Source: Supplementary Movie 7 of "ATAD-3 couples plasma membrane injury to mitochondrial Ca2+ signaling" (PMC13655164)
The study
The authors wound the epidermis of living young adult C. elegans, immobilised with levamisole, and film calcium inside mitochondria, testing which mitochondrial proteins affect its uptake.

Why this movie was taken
It tests a deletion mutant, micu-3(zju250), which lacks the worm homolog of mammalian MICU2/3. MICU proteins are known gatekeepers of mitochondrial calcium uptake. The green signal is mito::GCaMP5, a calcium sensor in epidermal mitochondria, brighter when mitochondrial calcium rises; it also shows mitochondrial shape. A pulsed UV laser makes a large-scale wound, about 10 µm across according to the methods. Single panel, spinning-disk confocal, 63 frames. A clock in seconds is printed, reading 60 s in the last frame; the first frame has no time and is probably before wounding. The frame interval is not stated. The white bar has no printed length. The wound site is not labelled.

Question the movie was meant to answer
Does the mitochondrial calcium signal in the epidermis of this mutant change after a large laser wound, and if so when and where?

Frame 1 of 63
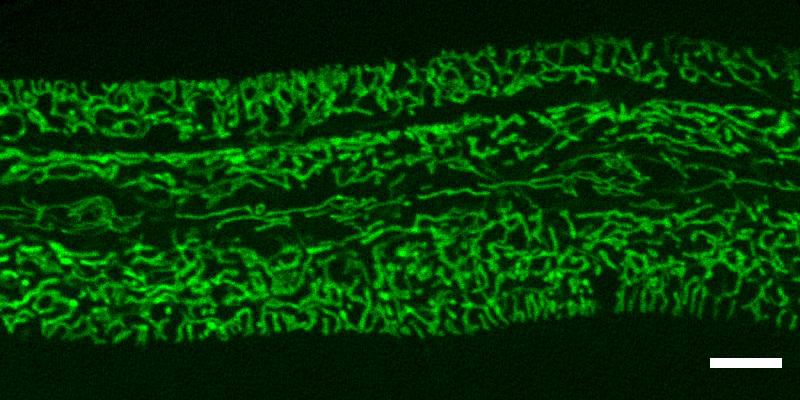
The subject is the adult worm's epidermis, largely one thin syncytium (hyp7) beneath the cuticle, whose mitochondria share a continuous cytoplasm. Calcium entering through a torn membrane can therefore spread far from the wound. In other work, epidermal wounding raises cytosolic calcium, and mitochondria take some of it up through the uniporter MCU, driven by their membrane potential. MICU proteins in the intermembrane space keep that channel closed at low calcium and help it open when calcium rises. Without MICU-3, uptake after wounding could be weakened, altered in timing or little changed, which is what the laser wound will test.

For now the tissue appears intact and at rest. Mito::GCaMP5 shows fine, branched and looped mitochondria, with no focal flare or spreading gradient. Mitochondria form dense meshes in the outer bands and run as long, sparse threads along the body axis between them, probably where the epidermis thins over muscle; the mitochondria-poor stripes may mark muscle or seam-cell borders. The mutant thus keeps a largely tubular network, without widespread fragmentation. The visible signal need not mean calcium is high, since the sensor has some resting fluorescence, and without a wild-type animal this frame cannot show whether losing MICU-3 shifts baseline matrix calcium.

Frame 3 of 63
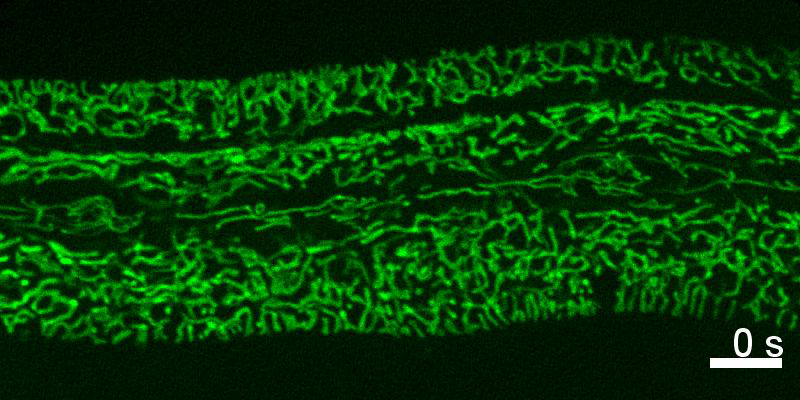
The epidermis is still at baseline as the clock reaches 0 s. Mito::GCaMP5 stays steady along the individual tubules, with no bright focus, no spreading rise and no gap torn in the network, and the same loops and branches keep their positions. Matrix calcium in this micu-3 mutant is therefore stable over these few frames, without spontaneous transients that could later be mistaken for a wound response.

If the 60 s of clock time spans the remaining 60 frames evenly, each frame is about one second. That is too coarse to resolve the first instants of calcium entry. Zero probably marks the laser pulse or the last image before it. If the pulse has already fired, either calcium has not yet reached the matrix in detectable amounts or this image was taken too early, so the lack of a rise here says nothing yet about whether uptake needs MICU-3.

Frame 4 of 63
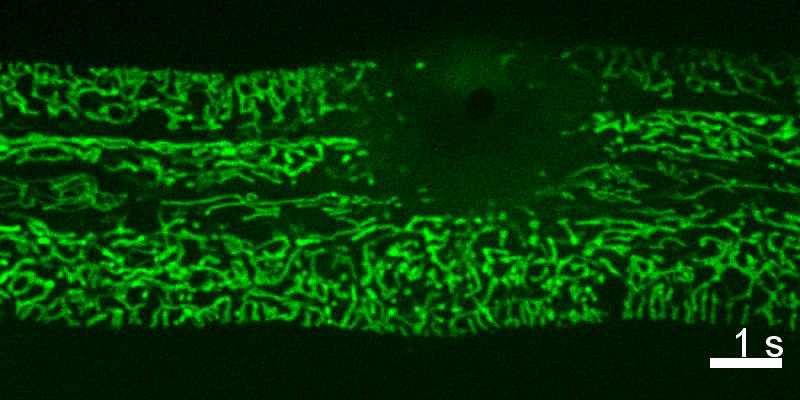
The laser has now torn the epidermis, placing the injury between the 0 s and 1 s images and supporting a frame interval of about one second. Tubular mitochondria have vanished from a broad zone around a small dark round spot, probably the puncture itself or a bubble, leaving faint diffuse signal. That haze could be mito::GCaMP5 spilled from ruptured mitochondria or out-of-focus tissue; bleaching or displacement from the focal plane could contribute to the loss. Both flanks have pulled away from the wound along the body, one two to three times as far as the other, so they are already about a third of a scale bar farther apart. That fits mechanical recoil of a tissue under tension, with some body movement.

At the margin, and in the band beside the wound, more mitochondria are short or rounded, an early sign of fragmentation or swelling. Farther away, tubules and loops persist. No strong flare rings the wound: the total signal beside it is only about 5–15% above its level at 0 s, so a large matrix calcium rise is not yet evident in this mutant. Slight refocusing could explain that difference.

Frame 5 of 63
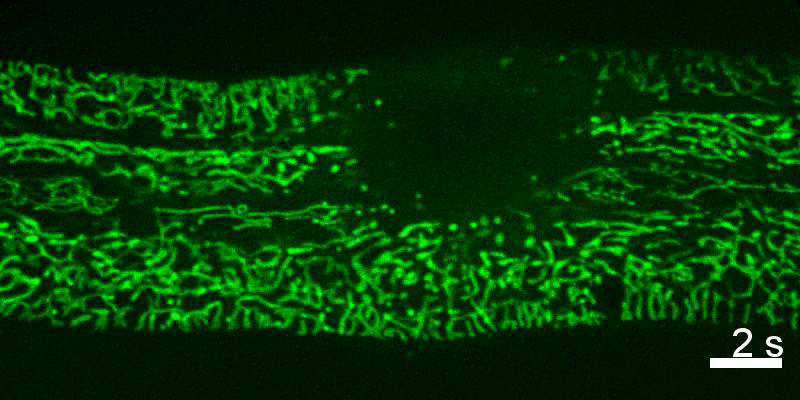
The damage is now resolving into a mitochondria-poor wound zone bordered by fragmenting mitochondria. Next to the gap, and along the edge of the dense band beside it, more mitochondria are separate rods or round beads, while farther away threads and loops keep their shapes. This steep gradient probably reflects local calcium overload, swelling or mechanical rupture near the injury, rather than network-wide fission.

The dark round spot has disappeared within a second, so it was more likely a short-lived laser bubble than the lasting puncture. The haze has also faded, as expected if released sensor diffused away or bleached, or if the displaced tissue settled. Tissue on one flank has drawn farther from the wound and its body edge dips inward, consistent with recoil, pressure loss or muscle contraction.

The dense band beside the wound is now about 14–23% brighter in total than at 0 s, falling to about 10% or less on the distant flanks. Rounding alone concentrates sensor without adding signal, so this small graded rise could be modest matrix calcium uptake, although refocusing or residual haze could also produce it. Mito::GCaMP5 shows no strong front spreading through the distant network, so by 2 s widespread matrix calcium uptake is not evident in this mutant.

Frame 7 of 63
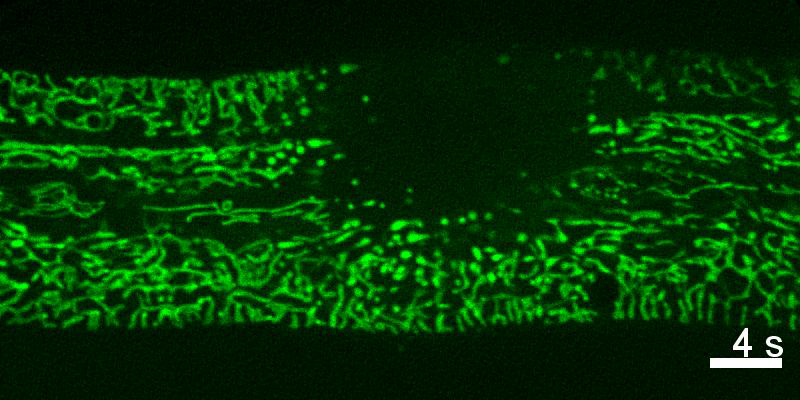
Mitochondria beside the wound are still rounding up, and the change is moving outward into surviving epidermis. At 2 s most beads lay at the margin, but by 4 s mitochondria deeper in the dense flanking band and at the edge of the recoiled flank have become beads or thick short rods, while distant loops and threads keep their form. This delayed spread suggests an ongoing response, probably to calcium or osmotic stress diffusing from the tear, rather than laser rupture alone. In other work, wounding fragments worm epidermal mitochondria rapidly through cytosolic calcium and MIRO-1, and mcu-1 mutants still fragment normally [PMC7044169]; losing MICU-3 does not prevent such rounding here either.

The near-wound beads look brighter, most clearly in the dense band, which fits local matrix calcium uptake. Yet the total signal of much of that band is already falling back from its level at 2–3 s while the beads stay bright, so packing of sensor into each spot probably accounts for much of their brightness. Distant mito::GCaMP5 remains within about 10% of its resting level in the dense band, so no strong tissue-wide uptake is evident. The recoiled flank retreats a further 0.15–0.25 scale bar while the opposite flank drifts the same way much less, so the wound is still gaping, and the gap remains empty of mitochondria.

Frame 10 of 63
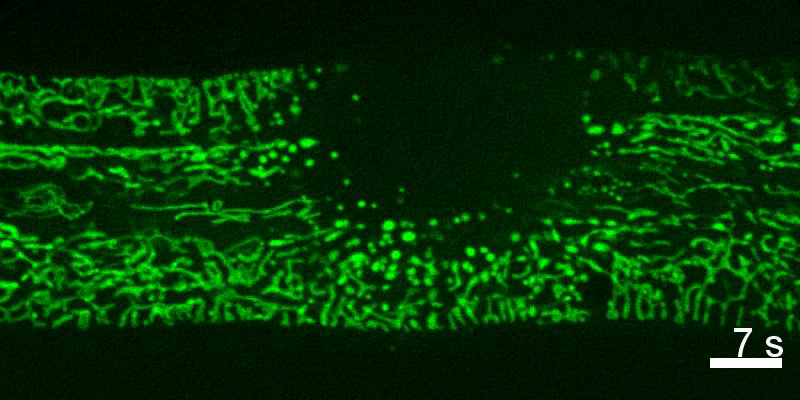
Mitochondria around the wound continue to convert from tubules into separate round bodies. Between 4 and 7 s the pointed, irregular fragments on the margins become smooth beads, and more of the short rods in the dense flanking band round up. This gradual change fits matrix swelling or loss of tubule support, as well as fission, probably driven by calcium or osmotic stress near the tear.

Mito::GCaMP5 stays brightest in these beads but shows no further rise, and the distant loops and threads keep both shape and signal. By 7 s, then, the mutant shows no strong matrix calcium wave through the shared cytoplasm. Uptake could be weak or confined to the margin, but without a wild-type animal or cytosolic calcium signal, this cannot be assigned to losing MICU-3.

The wound is still being pulled open. Both flanks move the same way along the body, but the recoiled flank moves about three times as far, so they separate by another tenth of a scale bar. About three quarters of the opening seen by the end of recoil is now complete, probably as tension in the torn tissue and body wall relaxes. The gap shows no mitochondrial re-entry.

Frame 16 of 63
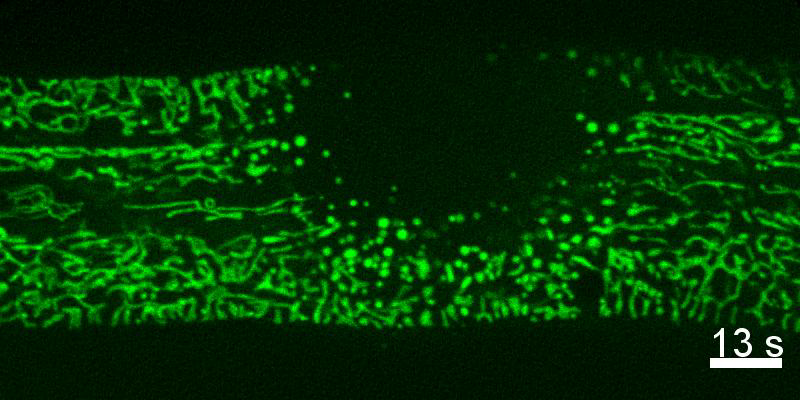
The wound response has slowed, as mitochondria near the tear go on rounding up while the rest of the network stays tubular. From 7 to 13 s, elongated or teardrop-shaped mitochondria on both flanks become smooth spheres, and more short rods turn into beads in the dense band bordering the gap, mostly within the zone already affected. The beaded zone extends outward only slightly in these seconds. This suggests that the injury signal falls off with distance, perhaps because the epidermis buffers and pumps out calcium, or that only mitochondria near the tear experience enough osmotic or mechanical stress. Rounding without clear dispersal fits swelling or collapse of already separated pieces better than rapid fission.

Mito::GCaMP5 shows no clear delayed rise in distant loops and threads, extending the absence of an evident tissue-wide matrix calcium response to 13 s. The marginal beads remain bright while the total signal of the surrounding band drifts down, as expected if compaction rather than continuing uptake keeps them bright. The recoiled flank still moves three times as far as the other, so the wound keeps opening more slowly: about nine tenths of its final separation is reached by 13 s. The gap regains no mitochondria.

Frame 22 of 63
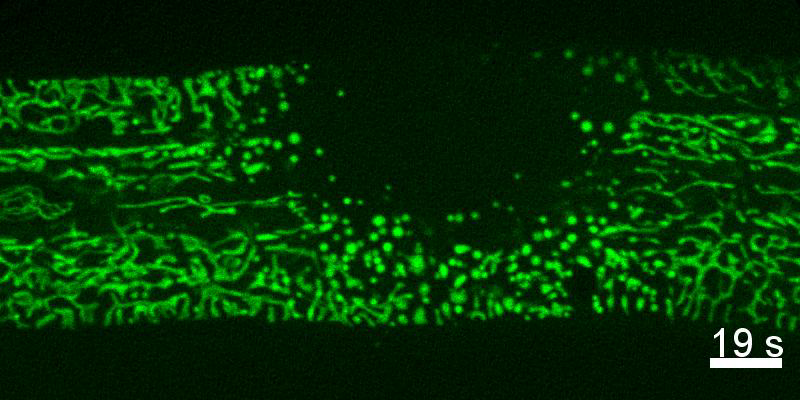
Mitochondrial rounding is still creeping outward from the wound, so the injury signal has not yet stopped at the earlier margin. Between 13 and 19 s, comb-like tubules in the dense band, just beyond the small dark notch on one flank, become short rods and beads. On the opposite flank, the wound-facing ends of the long axial threads become more beaded. These mitochondria looked intact seconds after the tear, so direct laser rupture is unlikely; calcium, osmotic stress or local loss of membrane potential is probably reaching them gradually, by stepwise fission or by swelling.

Farther out, loops and threads remain tubular, and mito::GCaMP5 shows no clear rise beyond a few percent. Shape change thus advances without an evident matrix calcium wave, though this sensor cannot exclude small uptake. In other work mcu-1 mutants fragment normally after wounding, whereas loss of the cytosolic calcium channel GTL-2 reduces fragmentation [PMC7044169], so the advance need not depend on matrix calcium at all. The flanks still part by a few hundredths of a scale bar, so recoil is nearly spent, and the gap remains empty of mitochondrial networks.

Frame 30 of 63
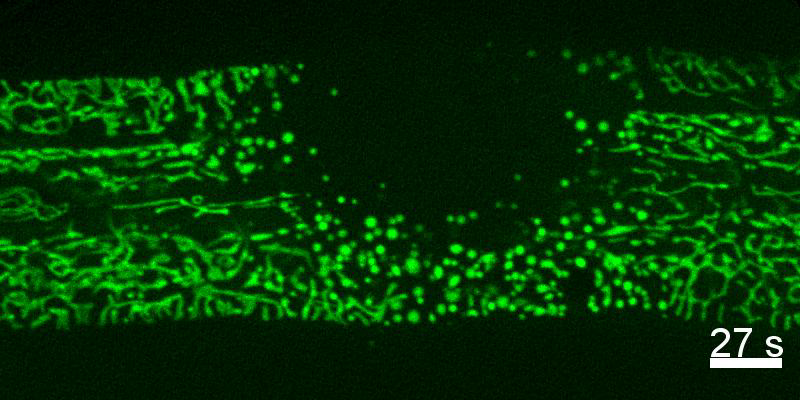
The rounding front is advancing only slowly, and between 19 and 27 s it mostly completes conversion in a narrow border zone. Just beyond the notch in the dense band, the short rods along the body edge contract into beads. Slightly farther in, a long tapered mitochondrion gradually becomes a short, thick spindle without visibly splitting. That supports swelling or retraction of individual mitochondria as one route to rounding, alongside fission. The polygonal mesh immediately beyond remains connected, so neighbours in the same syncytium differ sharply in fate, perhaps because calcium or osmotic stress must pass a local threshold, or because the meshwork is better anchored.

The thickening spindle looks brighter, but shortening concentrates mito::GCaMP5, so this is weak evidence for calcium uptake. Distant threads and loops show no sustained rise, extending the lack of an evident tissue-wide matrix response in this mutant to 27 s. Both flanks still drift together, and no mitochondrial network re-enters the wound.

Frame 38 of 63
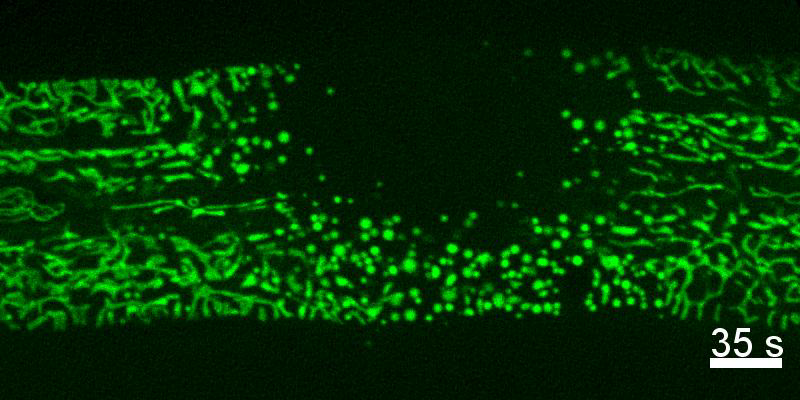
Mitochondria just outside the beaded zone keep shortening on both flanks, so the injury signal still acts there half a minute after the tear. The spindle followed earlier contracts steadily into a blunt, thick rod without visibly dividing, strengthening the case for swelling or retraction. On the same flank, the wound-facing half of the dense band of axial threads breaks into rods and beads, and tubules at the edge of the polygonal mesh shorten into separate rods. On the opposite flank a long curved tubule in the dense band gives way to rods and beads, which fits fission or breakage. The mesh is therefore less protected than I suggested at 27 s, although its main polygon stays connected. Delayed change fits slowly accumulating calcium or osmotic stress, or gradual loss of membrane potential, better than a fixed early boundary.

Mito::GCaMP5 remains bright in the compact bodies. Total signal around the polygonal mesh has crept up by about 10–15% since 7 s, but the axial bands and the opposite flank have not gained signal, so a patchy change of focus is more likely than a tissue-wide matrix response, which is still not evident at 35 s. The wound gap neither closes nor regains a network.

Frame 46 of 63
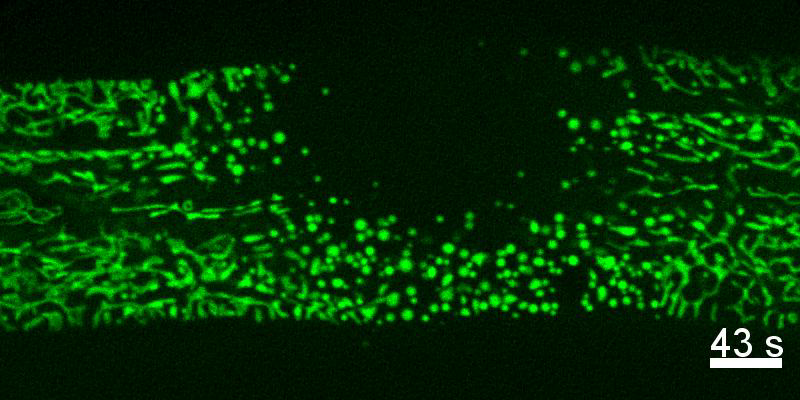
Mitochondrial remodelling is now slow and confined mainly to the transition zone between beads and tubules, so the injury signal is probably weakening there or has already acted on most susceptible mitochondria. Beside the wound-facing end of the long axial threads, an angular mitochondrion becomes rounder bodies, and short rods nearby thicken slightly. The outer stretch of a thin axial pair looks more segmented, consistent with constriction or breakage, although a small focus change could also interrupt such thin threads. A small ring-shaped mitochondrion on this pair keeps its form, as do the longer threads farther from the wound and the main polygon of the opposite mesh.

Mito::GCaMP5 shows no late wave or sustained rise in the distant network, so an evident tissue-wide matrix calcium response remains absent in this mutant at 43 s. Marginal beads stay bright and neither disperse nor rejoin into tubules, showing no structural recovery yet. Both flanks drift together, and the gap stays open and without a network.

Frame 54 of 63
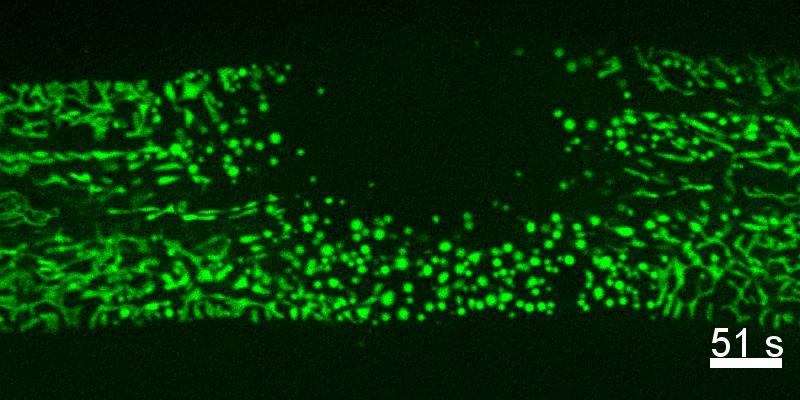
Mitochondria beyond the beaded zone keep dividing or retracting slowly, while the marginal beads have settled into a stable state. On the thin axial pair, the strand beside the ring-shaped mitochondrion first thins, then separates into a thick short rod and smaller outer pieces. The gap persists over several seconds while neighbouring mitochondria stay sharp, so real breakage now looks more likely than the focus change I allowed for at 43 s. Constriction followed by separation fits division, although tension or swelling could also pinch a thread apart. In the dense band of the same flank, well beyond the early margin, tubules along the body edge thicken and break into bright rods and beads, so rounding still reaches mitochondria that were tubular half a minute earlier. The ring persists but narrows, and the farthest meshes remain largely tubular.

Mito::GCaMP5 shows no late wave beyond the wound margin. In the dense band of this flank, individual mitochondria brighten as they shorten, but their summed signal barely changes, which is what compaction predicts and uptake does not. An evident tissue-wide matrix calcium response is therefore still absent in this mutant at 51 s. The beads keep their signal, suggesting that they still retain the matrix sensor, but they do not fuse back into tubules. No network re-enters the gap.

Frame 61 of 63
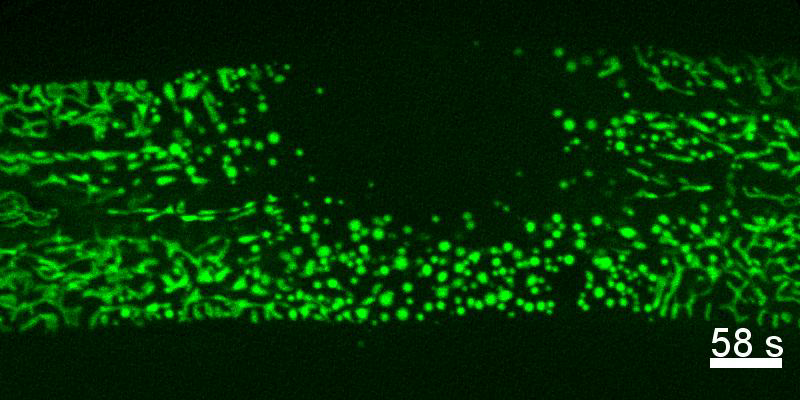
The wounded epidermis has nearly reached a steady state, with damaged mitochondria next to the tear and a largely tubular network farther away in the same syncytium. From 51 to 58 s, the marginal beads keep their size, position and mito::GCaMP5 signal. The parallel tubules at the edge of the polygonal mesh also persist, with only small changes in shape that a slight focus shift could explain. The injury signal has therefore probably weakened below what is needed to round more mitochondria, perhaps because calcium is being buffered or the membrane is resealing, though neither is visible here.

Mito::GCaMP5 shows no late wave or sustained rise in the distant network, so any evident matrix calcium increase in this mutant remains limited to the margin, where compaction could also brighten mitochondria. The stable beads argue against progressive rupture but do not prove that they are still energised. They do not rejoin into tubules, and no network re-enters the gap, so repair is not yet visible.

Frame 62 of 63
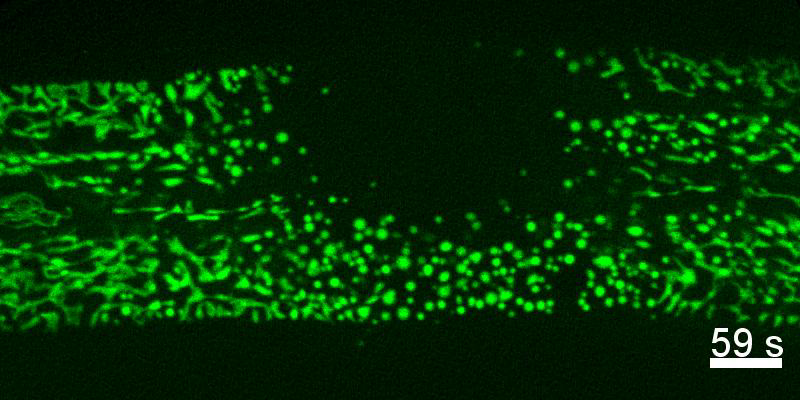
The mitochondria beyond the bead zone abruptly change appearance on both flanks, most likely because the tissue moved or deformed rather than because injury spread. Between 58 and 59 s, the parallel tubules at the edge of the polygonal mesh give way to a branched cluster around a bright hub, and the mesh on the opposite flank also looks redrawn. Such broad change within a second, after many seconds of slow remodelling, is too fast for ordinary fission and fusion. A small muscle twitch could bunch flexible tubules or bring another depth into focus. Marginal beads largely keep their arrangement and barely move, whereas the mesh near the hub shifts about four times as far as they do and the opposite mesh somewhat less, reversing the earlier drift. That uneven jump fits local tissue movement.

Mito::GCaMP5 is bright at the hub, but overlapping or gathered tubules could explain this without calcium uptake. The total signal around the mesh drops slightly instead of rising, and no wave accompanies the change. The near-steady state I described at 58 s still holds for the beads but not for the mesh. The gap remains without a network.

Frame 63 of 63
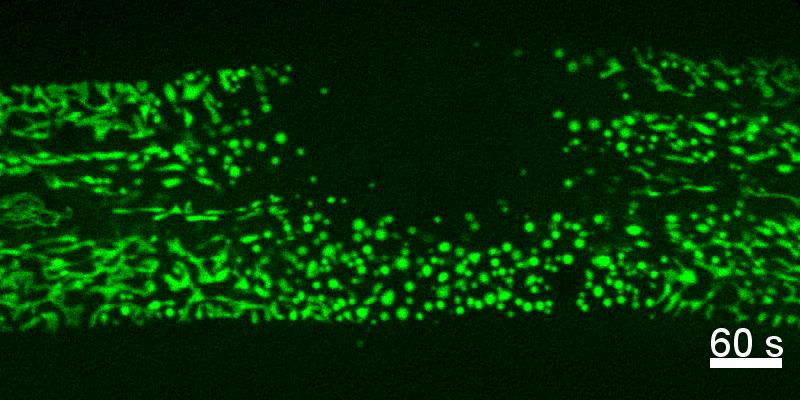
The epidermis and its mitochondria are essentially unchanged in the last second, apart from a slight shared drift along the body. Beads, short rods and the branched cluster around the bright hub keep their shapes. Because the cluster persists, any twitch behind the apparent reorganisation at 59 s has not reversed, and a lasting shift in tissue position or focus remains possible. Mito::GCaMP5 in the hub does not spread or clearly brighten, so this is not the start of a calcium wave.

Over 60 s, this micu-3 mutant shows strong local mitochondrial rounding without an evident tissue-wide matrix calcium rise. Marginal brightness fits local uptake, compaction of the sensor, or both. Weak uptake without MICU-3 could explain the quiet distant network, but so could little calcium reaching it; separating these needs wild-type and cytosolic calcium comparisons. The wound remains without a mitochondrial network, though membrane resealing cannot be judged with this marker.

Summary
Mitochondria in the worm epidermis share one largely continuous cytoplasm, so calcium or osmotic stress from a torn membrane could reach distant organelles. Before wounding, through 0 s, this micu-3 mutant keeps a tubular network with steady mito::GCaMP5. By 1 s the laser has removed mitochondria from a broad gap. The flanks then pull apart along the body, mostly by retreat of one side: about nine tenths of the opening is reached by 13 s and nearly all by 19 s. From 2–4 s, mitochondria at the margin become bright beads. Rounding then creeps through the dense band beside the gap and into both flanks, partly by shortening and partly by apparent breakage, reaching the axial threads by 27–35 s and body-edge tubules of one flank by 51 s. From 51 to 58 s the tissue is nearly steady, and many of the farthest tubules persist at 60 s. The gap regains no network. At 59 s the meshes shift abruptly and unevenly, so tissue movement or refocusing probably explains their new appearance.

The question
Largely answered for the first minute: no strong rise is evident. Following the tissue, total signal in the dense band beside the wound is about 14–23% above rest at 2 s (frame 5), then falls to between 10% below and 10% above rest, while individual beads brighten as they compact. Distant signal is unchanged on one flank; on the other it is up to about 20% higher, patchily, and drops with the shift at 59 s, so focus could explain it. In the study's other large-wound movies of control, mcu-1 and emre-1 animals, mitochondria near the wound flare several-fold within 0.2 s. In one, the flare fills the field by about 7 s; in two, a general several-fold rise comes only after about 100 s. The files labelled control and mcu-1 look exchanged, so I do not rely on those labels. This movie ends at 60 s and cannot exclude such a late rise. One animal, with unknown display scaling, also cannot show that losing MICU-3 is the cause.

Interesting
First, rounding spreads for tens of seconds without an evident matrix calcium wave (4, 19, 51 and 60 s). In other work mcu-1 mutants also fragment normally, while fragmentation needs cytosolic calcium and MIRO-1 [PMC7044169]. Cytosolic calcium therefore probably drives it here, though osmotic stress or depolarisation could contribute. The spread is fairly certain, its cause is not. Cytosolic GCaMP and a membrane-potential dye in micu-3 worms, with and without miro-1, would test this.

Second, a long spindle shortens into a thick rod without visibly dividing (19–35 s), while a thin axial strand separates (43–51 s). Swelling or retraction may therefore act alongside division. Wound-induced fragmentation does not require DRP-1 [PMC7044169], so this breakage need not be ordinary fission. I am moderately sure; thin connections could be missed. Faster volumetric imaging with a calcium-insensitive matrix marker, in drp-1 and miro-1 mutants, could test this.

Third, the resting network looks brighter here than in the other large-wound movies. If the display scaling matched, losing a gatekeeper might have raised resting matrix calcium and left the sensor or the mitochondria less room to respond. This is a guess, because scaling is not stated. Ratiometric or calibrated matrix imaging before wounding, followed for at least 200 s after it, would separate a high baseline from blocked or delayed uptake. Marginal beads retain sensor but do not refuse by 60 s, which is expected, since fragmented mitochondria elsewhere take hours to recover [PMC7044169].

